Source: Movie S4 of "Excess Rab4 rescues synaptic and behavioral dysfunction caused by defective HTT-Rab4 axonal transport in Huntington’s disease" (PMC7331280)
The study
The authors film fluorescently tagged proteins in axons of Drosophila larvae to ask which vesicles the huntingtin protein (HTT) and the small GTPase Rab4 travel on, and what this means for Huntington's disease.

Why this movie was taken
It is one of a set of two-colour movies pairing Rab4 or HTT with candidate cargo proteins. A dissected third-instar female larva expresses Rab4-mRFP (red) and nSyb-GFP, tagged synaptobrevin, a synaptic vesicle protein (green). No disease form of HTT is described for this larva. Both colours were recorded simultaneously through a beam splitter in axons of a segmental nerve, mid-region of the larva, and merged in one panel; overlap of red and green looks yellow. The methods give 150 frames at 500 ms exposure, about 75 s in all. The yellow arrows were added by the authors. The scale bar has no printed length, and which end of the nerve faces the cell bodies is not marked.

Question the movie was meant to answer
How do the Rab4 and synaptobrevin signals move along the axons, and do they travel together or separately?

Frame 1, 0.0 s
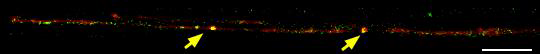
The axons of this segmental nerve are long supply lines between neuronal cell bodies and distant synapses. In fly axons generally, microtubules point their plus ends away from the cell body, so kinesins haul cargo outward and dynein hauls it back. Synaptobrevin is the vesicle SNARE that drives transmitter release; it is made in the cell body and must be shipped out on precursor vesicles. Rab4 is a GTPase best known from recycling endosomes, where its GTP-bound form sits on the membrane and recruits effectors. The movie asks whether one moving membrane carries both proteins.

At the start, the axons hold a mixed population. Rab4 forms a faint, nearly continuous lining along the fine axon tracks, probably a cytosolic pool plus many small vesicles too close to resolve, while synaptobrevin appears as scattered small puncta, some with little Rab4. Both proteins coincide in a few bright, compact spots, including the two the authors marked and a smaller one just beside the first in the same axon. These could be shared vesicles, but clusters of stalled cargo or separate vesicles lying within the resolution limit would look the same. One frame shows no motion; the two signals travelling in step would be much stronger evidence of shared carriage.

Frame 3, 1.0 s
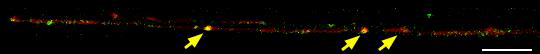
The first marked carrier has started to move, with Rab4 and synaptobrevin travelling together. It slides along its axon toward the smaller double-positive spot beside it, going further in the second half-second than in the first. That neighbour and the second marked spot hardly shift, so this is not the whole nerve drifting. Both signals were recorded simultaneously and stay overlapped as the spot moves, the first support for one membrane carrying both proteins, though about a tenth of the scale bar is a short run. A microtubule motor is probably pulling it, but with the nerve's polarity unmarked, kinesin and dynein cannot be told apart.

The second marked spot stays put, perhaps paused, tethered or part of a stalled cluster. The authors now mark a third site, where a faint spot with both signals stands out at the end of a Rab4-rich stretch; whether it moves is still unclear. Elsewhere, synaptobrevin puncta with little Rab4 persist, so overlap is not universal.

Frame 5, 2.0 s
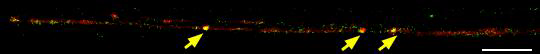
The third marked site now proves to be a moving carrier with both proteins. It emerges from the Rab4-rich stretch as a compact spot and runs toward the second marked spot, covering about a fifth of the scale bar in one second. If the faint spot seen earlier is the same carrier, it has sharpened as it moved, perhaps by leaving an unresolved crowd or entering focus rather than by gaining cargo. Rab4 and synaptobrevin stay overlapped, which strengthens the case for one shared membrane.

The first carrier continues the same way but more slowly, closing on its small neighbour. The second stays within its flicker.

Not everything goes this way. On a parallel track near the first carrier, a dim Rab4-rich spot with little synaptobrevin travels in the opposite direction, covering about a third of the bar in the same second. Traffic is therefore already bidirectional, and some of it carries mainly Rab4, while a stationary Rab4-rich spot elsewhere rules out tissue drift. Kinesin and dynein remain unassigned, and axons of opposite polarity could lie side by side.

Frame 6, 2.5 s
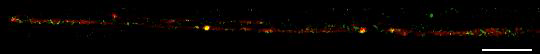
The two mobile carriers appear to have stalled almost together. The first stops closing on its small neighbour: it keeps both Rab4 and synaptobrevin, but the gap is no narrower, and its slight backward shift is too close to the flicker to call a reversal. The third carrier gains only a few hundredths of the scale bar toward the second, far less than during its earlier run, and looks dimmer and less compact, perhaps because it has slipped partly out of focus.

Such stop-and-go movement is typical of axonal vesicles in other work, where motors detach, meet obstacles or pull against opposing motors. Nothing here separates those causes. Rab4 and synaptobrevin stay overlapped in the first carrier through the pause, as expected if both sit on one membrane, though a stationary spot is weaker evidence than a moving one.

The second marked spot has not advanced, so the creep suggested earlier is not supported.

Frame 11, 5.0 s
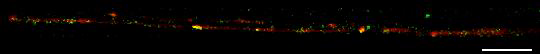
Opposing traffic is now plain in several parts of the nerve, and much of it carries mainly Rab4. A Rab4-rich spot beyond the third marked carrier heads away from the second marked spot, covering roughly 0.6 of the scale bar in two seconds before stopping beside a Rab4-rich stretch. Another, just beside the second marked spot, runs the opposite way, the first carrier's direction. Both show little synaptobrevin, so Rab4 probably also rides membranes lacking this cargo, although weak nSyb-GFP could be missed. Opposite runs suggest kinesin and dynein are both at work, unless the spots lie in axons of opposite polarity.

The first carrier's stall was only a pause: after creeping, it speeds up in the last half-second and reaches its small neighbour, Rab4 and synaptobrevin still together. Contact here need not mean fusion. The third carrier slips back about 0.1 of the bar, then runs forward about a quarter of the bar to the near edge of its Rab4 stretch. A small double-positive spot appears between the first and second carriers at about 3 s, edges opposite to the first carrier and parks. The second marked spot stays put.

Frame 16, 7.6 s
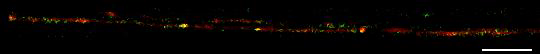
The first carrier makes a second run and then slows almost to a halt. It covers about a fifth of the scale bar in the first second, then only a few hundredths over the next second and a half. Rab4 and synaptobrevin stay overlapped through both phases, strengthening the case for one shared membrane. The elongated pair formed on contact becomes one compact spot, and no small double-positive spot is left at the meeting point. The neighbour may have fused with it, travelled alongside within the resolution limit, or dimmed from view. The slowdown could reflect motor detachment, an obstacle or opposing motors.

The second marked spot and the double-positive spot between it and the first carrier stay in place, so shared cargo includes a paused population. The third carrier is no longer distinct from its Rab4-rich surroundings.

The Rab4-rich spot that had run outward beyond it was only pausing. It holds at the edge of the long Rab4 stretch until about 6.5 s, with a slight backward shift, then resumes its outward run, entering the stretch and advancing about 0.4 of the bar in the last second.

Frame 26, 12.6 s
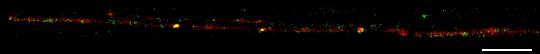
The first carrier stays nearly still for about 3.5 s, its small backward shift too close to the flicker to call a reversal. It then resumes its original direction, covering nearly a fifth of the scale bar in the last second and a half. Rab4 and synaptobrevin restart together, so shared carriage now survives repeated pauses. Its motors were therefore probably disengaged or opposed rather than lost.

The double-positive spot between it and the second marked spot shifts about a tenth of the bar the opposite way, mostly in one half-second step. It was paused or loosely tethered, not permanently fixed. The second marked spot barely moves.

The Rab4-rich spot that had run outward turns round. It halts inside the long Rab4 stretch until about 9.1 s, then travels about one bar length back toward the second marked spot in 3.5 s. Its continuous track makes one reversing membrane the best reading, with little synaptobrevin aboard, so Rab4 vesicles also change direction without this cargo. A second, smaller spot with clear synaptobrevin follows the same way from farther back, covering about 0.6 of the bar between 8.1 and 10.6 s.

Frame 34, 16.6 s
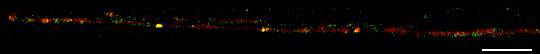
The first carrier turns its restart into its longest unbroken advance so far, covering about a third of the scale bar in four seconds. It goes more slowly than in its earlier bursts, easing further after about 14.6 s and quickening in the last half-second, but never clearly stalls or reverses. Rab4 and synaptobrevin stay together throughout, and their brief fringe of mismatch does not persist, so one shared membrane remains the best reading. Slow, uneven progress could mean few engaged motors, drag from opposing motors, or a crowded axon.

The double-positive spot behind it ends almost where it began, so its earlier backward shift did not become a run. The second marked spot edges about 0.07 of the bar in the carrier's direction late on, too little yet to call transport.

The returning Rab4-rich traveller reaches the stretch just short of the second marked spot and is lost there by about 14.6 s. A smaller spot with both proteins crosses the same stretch a second later. At 16.6 s a Rab4-rich spot lies just past the second marked spot; it could be one of these having slipped by, but the passage itself is not seen.

Well ahead of the first carrier, a Rab4-rich spot with little synaptobrevin appears to move the same way, nearly a fifth of the bar in the last half-second.

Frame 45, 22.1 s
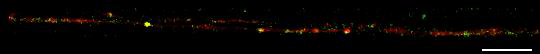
The second marked spot now proves mobile: it advances about 0.2 of the scale bar in the first carrier's direction, with a near-pause around 18-20 s and its clearest progress in the last two seconds. The double-positive spot between them shifts far less, so nerve drift cannot explain this. The slow creep suggests intermittent motor engagement or a loosening tether. Rab4 persists while its synaptobrevin signal varies, making shared cargo less certain here than in the first carrier.

The first carrier adds nearly 0.3 of the bar by 19.1 s, then stalls for three seconds, making only flicker-sized shifts. Both proteins stay together throughout, so the pause does not separate them.

The Rab4-rich spot just past the second marked spot runs ahead of it, covering nearly a bar by 20.6 s and slowing as it goes. At its turning point both signals become bright for about a second. By 22.1 s a Rab4-rich spot lies about a third of the bar back toward the second marked spot, while a faint signal with both proteins remains at the meeting point. Two membranes probably crossed there, the Rab4-rich one turning back, rather than one vesicle briefly gaining synaptobrevin.

The Rab4-rich spot ahead of the first carrier is lost, so its apparent run remains unconfirmed.

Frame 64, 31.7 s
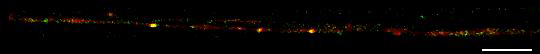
The second marked carrier turns its creep into sustained transport, advancing about 0.7 of the scale bar in the first carrier's original direction. It pauses from 23.7 to 25.2 s, just as the turned-back Rab4-rich spot reaches it and stops being distinct, then runs fastest over the next two seconds and stalls after 30.2 s. Rab4 and synaptobrevin advance together, so shared carriage here is now better supported. The pause at the encounter may be coincidence or mutual hindrance.

The first carrier starts to shuttle: it backs up about 0.16 of the bar by 23.7 s, returns by about 26 s, holds until nearly 30 s, then backs up again by a similar distance. Both proteins turn together, as expected for one membrane with kinesin and dynein competing on it; purified dynein and kinesin-3 on artificial vesicles alone give such runs, pauses and reversals [PMC10662051].

A small carrier with both proteins runs in the common direction up to the double-positive spot between them by 24.2 s. One emerges on its far side by about 25.2 s, advances about 0.3 of the bar by 29.7 s, then wavers. The larger spot hardly moves, so passing is likelier than fusion.

Far behind, a Rab4-rich spot with little synaptobrevin edges the common way between 28.2 and 30.7 s, then is lost near a Rab4 stretch.

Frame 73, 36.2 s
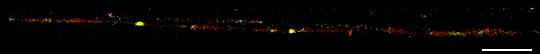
Two of the larger shared carriers resume transport in the common direction while a third probably goes the other way. The first carrier, last seen backing up, holds for about two seconds, then covers nearly 0.3 of the scale bar in its original direction. The second ends its stall and gains about 0.4 of the bar. The double-positive spot between them, nearly stationary until now, shifts about a quarter of the bar toward the second carrier after 33.2 s, becoming dimmer and less compact, so its identity is less secure.

If so, membranes carrying both proteins move both ways, probably by kinesin and dynein, though neighbouring axons too close to resolve could have opposite polarity. The second carrier's synaptobrevin signal weakens for a time but is strong again by 36.2 s, more likely a focus or detection change than cargo lost and regained.

The small double-positive carrier ahead of them edges in the common direction until about 33.7 s, then enters a Rab4 stretch. A similar spot at the far edge of that stretch by 36.2 s is probably the same carrier after a run of about 0.8 of the bar.

A Rab4-rich spot with little synaptobrevin appears behind the second carrier by 34.7 s and stays nearly put; its origin is unclear.

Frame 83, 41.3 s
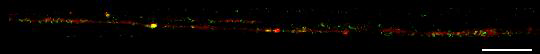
The first carrier now makes its longest backward run so far, with Rab4 and synaptobrevin still together. It hardly moves until about 38 s, backs up nearly 0.3 of the scale bar in all, mostly by 39.8 s, then almost stops. Both proteins reversing together again fits one membrane, probably with opposing motors taking turns.

The second carrier keeps its original direction, gaining about 0.2 of the bar by 38.8 s and then slowing. Its Rab4 persists while synaptobrevin drops sharply from 37.2 s and only partly returns. That weakens the case for stable shared cargo here: cargo may have separated, or focus and detection may have changed. The dim double-positive spot just ahead barely moves and keeps its synaptobrevin as the gap narrows.

The small double-positive carrier leaves the edge of its Rab4 stretch and runs toward the backing first carrier, covering over half a bar by 40.3 s. By 41.3 s it is no longer distinct; it may have passed, joined or faded. These opposed runs show bidirectional traffic of membranes carrying both proteins.

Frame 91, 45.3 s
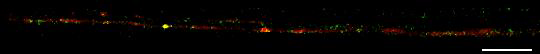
Vesicles move both ways and slip past or converge on one another. The first carrier's near-stop was brief: it backs up about 0.1 of the scale bar by 42.8 s, pauses a second, then gains another 0.13. Rab4 and synaptobrevin stay together, again fitting one membrane.

On its far side, a small double-positive spot appears by 42.3 s and moves away in the common direction, about 0.15 of the bar in the first second and then faster, about 0.6 of the bar in three seconds. It dims but can still be followed at 45.3 s. This is most likely the small carrier lost earlier, which therefore passed without joining, perhaps on another microtubule or in a neighbouring axon.

The second carrier catches the dim double-positive spot by 42.3 s; they form one compact spot that only creeps onward. Fusion and unresolved proximity look alike at first, but by 44.8-45.3 s the Rab4-rich signal lies on the leading side and the synaptobrevin-rich signal trails, the reverse of their order on approach. The second carrier is probably overtaking its neighbour.

From behind, a Rab4-rich spot runs nearly one bar in four seconds toward them, with synaptobrevin only briefly detectable, again suggesting a largely separate Rab4 membrane. It is still about 0.7 of a bar short of them.

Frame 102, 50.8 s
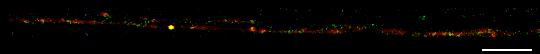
The compact spot formed by the second carrier and its dim neighbour comes apart, so complete fusion there is unlikely. A Rab4-rich front part separates by 46.3 s and advances about a quarter of the scale bar in the common direction, stalling by 48.3 s. A trailing part with more synaptobrevin follows more slowly and also stalls. Before contact the Rab4-dominant second carrier came from behind and the double-positive spot lay ahead; now that order is reversed. The front part is therefore probably the second carrier, having passed its neighbour on a separate motor attachment. Synaptobrevin flickers in both, so some exchange of cargo cannot be excluded.

The Rab4-rich arrival from behind did not take part: it stops about half a bar short by 46.8 s, and then becomes hard to follow.

The first carrier creeps backward, then shifts nearly 0.1 of the bar between 48.8 and 49.8 s and goes no further. Both proteins move together, again fitting one membrane.

Beyond it, the small double-positive carrier keeps its common-direction run, covering a further 0.85 of the bar by 48.3 s before it is lost in a Rab4 stretch. Opposed traffic evidently continues.

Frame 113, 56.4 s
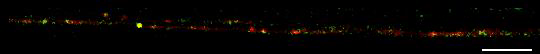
The first carrier ends its long backward spell and switches to a sustained run in its original direction. It builds speed, covering less than a tenth of the scale bar in the first second and more than a fifth between 54.4 and 55.4 s, then stops abruptly after about 0.6 of a bar in all. Rab4 and synaptobrevin reverse and run together, which is hard to explain unless one membrane carries both. It looks elongated while moving and compact at rest, perhaps because it moves during each exposure. Rising speed suggests that opposing motors disengaged or that it cleared an obstacle.

The front and trailing parts left by the second carrier's encounter stay stalled, so this is not nerve drift. From behind, a Rab4-rich spot approaches them, gaining about 0.7 of a bar from 51.8 to 55.4 s with synaptobrevin clear only near 54-54.4 s. It then backs up about 0.2 of a bar in two successive half-second steps, so reversal is likelier than a second vesicle.

Still farther back, another Rab4-rich spot, with both signals bright for only a moment, starts through the long Rab4 stretch at about 53.4 s and gains about half a bar the common way. Rab4 membranes with little of this cargo thus remain active.

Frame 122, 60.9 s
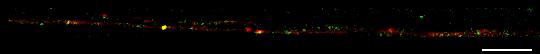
The first carrier now undoes most of its last run, backing up about half a scale bar without shedding either protein. It goes fastest at first, about 0.2 of the bar by 57.4 s, then slows steadily and almost stops by 60.4 s. Rab4 and synaptobrevin turn together once more, so one shared membrane remains the best reading. The gradual slowing suggests growing drag or resistance from opposing motors rather than sudden loss of its motors, though this is a guess.

Meanwhile the Rab4-rich spot behind the stalled pair turns again and runs the common way, gaining nearly half a bar by 59.4 s with little synaptobrevin. It then becomes indistinguishable from the trailing part, first as an elongated signal and by 60.9 s as one compact spot bright in both. Fusion and close passing look alike, as the earlier separation showed. The trailing and front parts shift slightly forward, opposite to the first carrier, which rules out nerve drift and fits continuing two-way transport.

Farther back, the other Rab4-rich spot leaves the long Rab4 stretch, crosses the gap to the next one and gains about 0.8 of a bar in all, again with little synaptobrevin.

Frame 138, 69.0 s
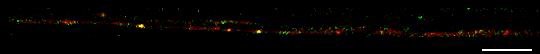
The first carrier turns round again and resumes its original direction, with Rab4 and synaptobrevin still together. It holds nearly still until 66.4 s, creeps less than 0.1 of the scale bar by 67.4 s, then covers over a third of a bar by 69.0 s. Another shared reversal after a pause fits one membrane whose opposing motors alternate.

The Rab4-rich front part advances about 0.4 of a bar the same way, while the trailing part stays put. Rab4 signal bridges the trailing and front parts at 61.4 s, and the front part looks brighter for about a second afterwards. A Rab4-rich edge shows on the trailing part at 63.4 s, and a separate Rab4-rich spot leaves it at 64.9 s, reaching the front part by 66.4 s, where two spots lie side by side. The late arrival, or another Rab4 membrane hidden in the trailing part, has therefore slipped past without lasting fusion.

Far behind, the other Rab4-rich spot continues fairly steadily, gaining about one bar in the common direction with little synaptobrevin. This again supports separate Rab4 membranes. Further back still, another creeps about 0.2 of a bar the opposite way from 64.9 s, so traffic remains bidirectional.

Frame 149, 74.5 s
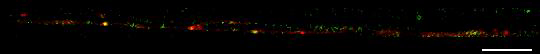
The first carrier turns its last restart into its longest forward run, about 0.7 of the scale bar in this stretch alone, with Rab4 and synaptobrevin together until it slows in the final second. Synaptobrevin then looks weaker relative to Rab4, but one closing frame cannot separate cargo loss from focus. Repeated shared runs, pauses and reversals still make one membrane, probably with opposing motors, the best reading.

The Rab4-rich front part advances about 0.8 of a bar the same way, its leading spot reaching its farthest point at 73.5 s and then easing back slightly within a Rab4 stretch. A second Rab4-rich signal closes in behind it. Synaptobrevin is briefly clear in the leading spot, so it does not lack this cargo entirely. The trailing double-positive part hardly moves; its continued separation argues against lasting fusion. The late Rab4-rich runner behind them covers about 0.7 of a bar, slowing to a stop by 73.5 s, with little synaptobrevin. Beyond the first carrier, another Rab4-rich spot appears by 71.5 s and travels oppositely, about 0.3 of a bar.

Rab4 thus shares some moving vesicles with synaptobrevin but probably also rides others with little or none, and traffic stays bidirectional; kinesin and dynein cannot be assigned.

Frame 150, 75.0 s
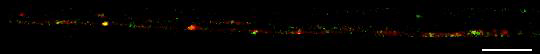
The first carrier has paused at the end of its long run, and it probably still holds its cargo. It shows no clear advance in this last half-second, yet synaptobrevin is again strong alongside Rab4. The weak synaptobrevin at 74.5 s was therefore more likely a focus or detection change than cargo loss, and one shared membrane remains the best reading.

In the Rab4 stretch behind it, the front part and the Rab4-rich signal closing in behind become one more compact spot, and synaptobrevin strengthens at its leading edge. Separate vesicles drawing together within the resolution limit explain this best, and one frame cannot show that cargo was gained. The trailing double-positive part stays put, and the late Rab4-rich runner remains stalled and dimmer, its shift within the flicker.

The movie thus ends with these membranes paused, not necessarily delivered, since their earlier stops were often followed by renewed runs.

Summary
Axons of this nerve carry Rab4 and synaptobrevin on a mixed, stop-and-go population of membranes, with traffic in both directions. The first marked carrier moves with both proteins from 1.0 s, alternating runs and pauses until about 19 s. It then shuttles, backing up at 22-24 s, 30-31 s and 37-50 s, with forward moves between, runs forward until 55.4 s, reverses by 60.4 s and makes its longest forward run from about 67 s. It ends roughly two scale bars along its original direction, of which slow nerve drift explains at most 0.2. The second marked carrier barely moves until about 16 s, then advances about 0.7 of a bar between 22 and 32 s. It meets a dim double-positive spot near 42 s and probably passes it by 46.3 s. A small double-positive carrier probably passes that same spot near 24-25 s and then, near 42 s, the first carrier. Rab4-rich spots with little synaptobrevin run both ways from the first seconds, and at least one turns round, near 9 s. Kinesin and dynein probably drive this traffic, but the nerve's unmarked polarity prevents assigning directions to them.

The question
The movie answers partly. Rab4 and synaptobrevin clearly travel together in the first carrier: their half-second steps match almost perfectly through the whole movie (correlation above 0.99), including shared reversals around 37-41, 51-56, 56-60 and 66-69 s. In the authors' companion Rab4 and Rab3 movie the bright tracks stay separate, so bleed-through between channels is an unlikely cause. One membrane is the best reading, though two tightly linked vesicles cannot be excluded. The second carrier gives weaker support, because its synaptobrevin signal fluctuates and falls after 37 s. Rab4 probably also travels with little or no synaptobrevin, as in the runs at 3-5, 9-13, 41-45 and 53-73 s, but dim nSyb-GFP could be missed. The movie cannot give the fraction shared or the motors used.

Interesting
First, the first carrier reverses repeatedly yet makes net progress. Opposing motors may stay bound and alternate, with a bias; dynein and kinesin-3 on artificial vesicles alone give runs, pauses and reversals [PMC10662051], and a kinesin-3, Klp98A, drives outward Rab4 movement in other fly larval neurons [PMC13070254]. The reversals are certain; the mechanism is a guess. Tracking carriers in nerves of known polarity, with reduced kinesin or dynein, would test it.

Second, stops recur at one place. Ahead of the second carrier's starting point, Rab4-rich runners stop or turn within about half a bar of each other near 21, 47, 55 and 73 s, and the second carrier stalls just beside this zone at 30-32 s. In worm motor neurons, synaptic vesicle precursors often pause at microtubule ends [PMC7873188]; a shared end or obstacle here is speculative. Imaging microtubules and mitochondria alongside would test it.

Third, carriers meet as one compact spot and then separate (42-51 and 60-66 s). In the first meeting the Rab4-rich and synaptobrevin-rich signals swap order, so passing is likelier than fusion, but brief fusion with sorting remains possible. I am fairly sure that they separate and unsure about exchange. Super-resolution imaging, or photoactivating one carrier's synaptobrevin and looking for transfer, would distinguish these.

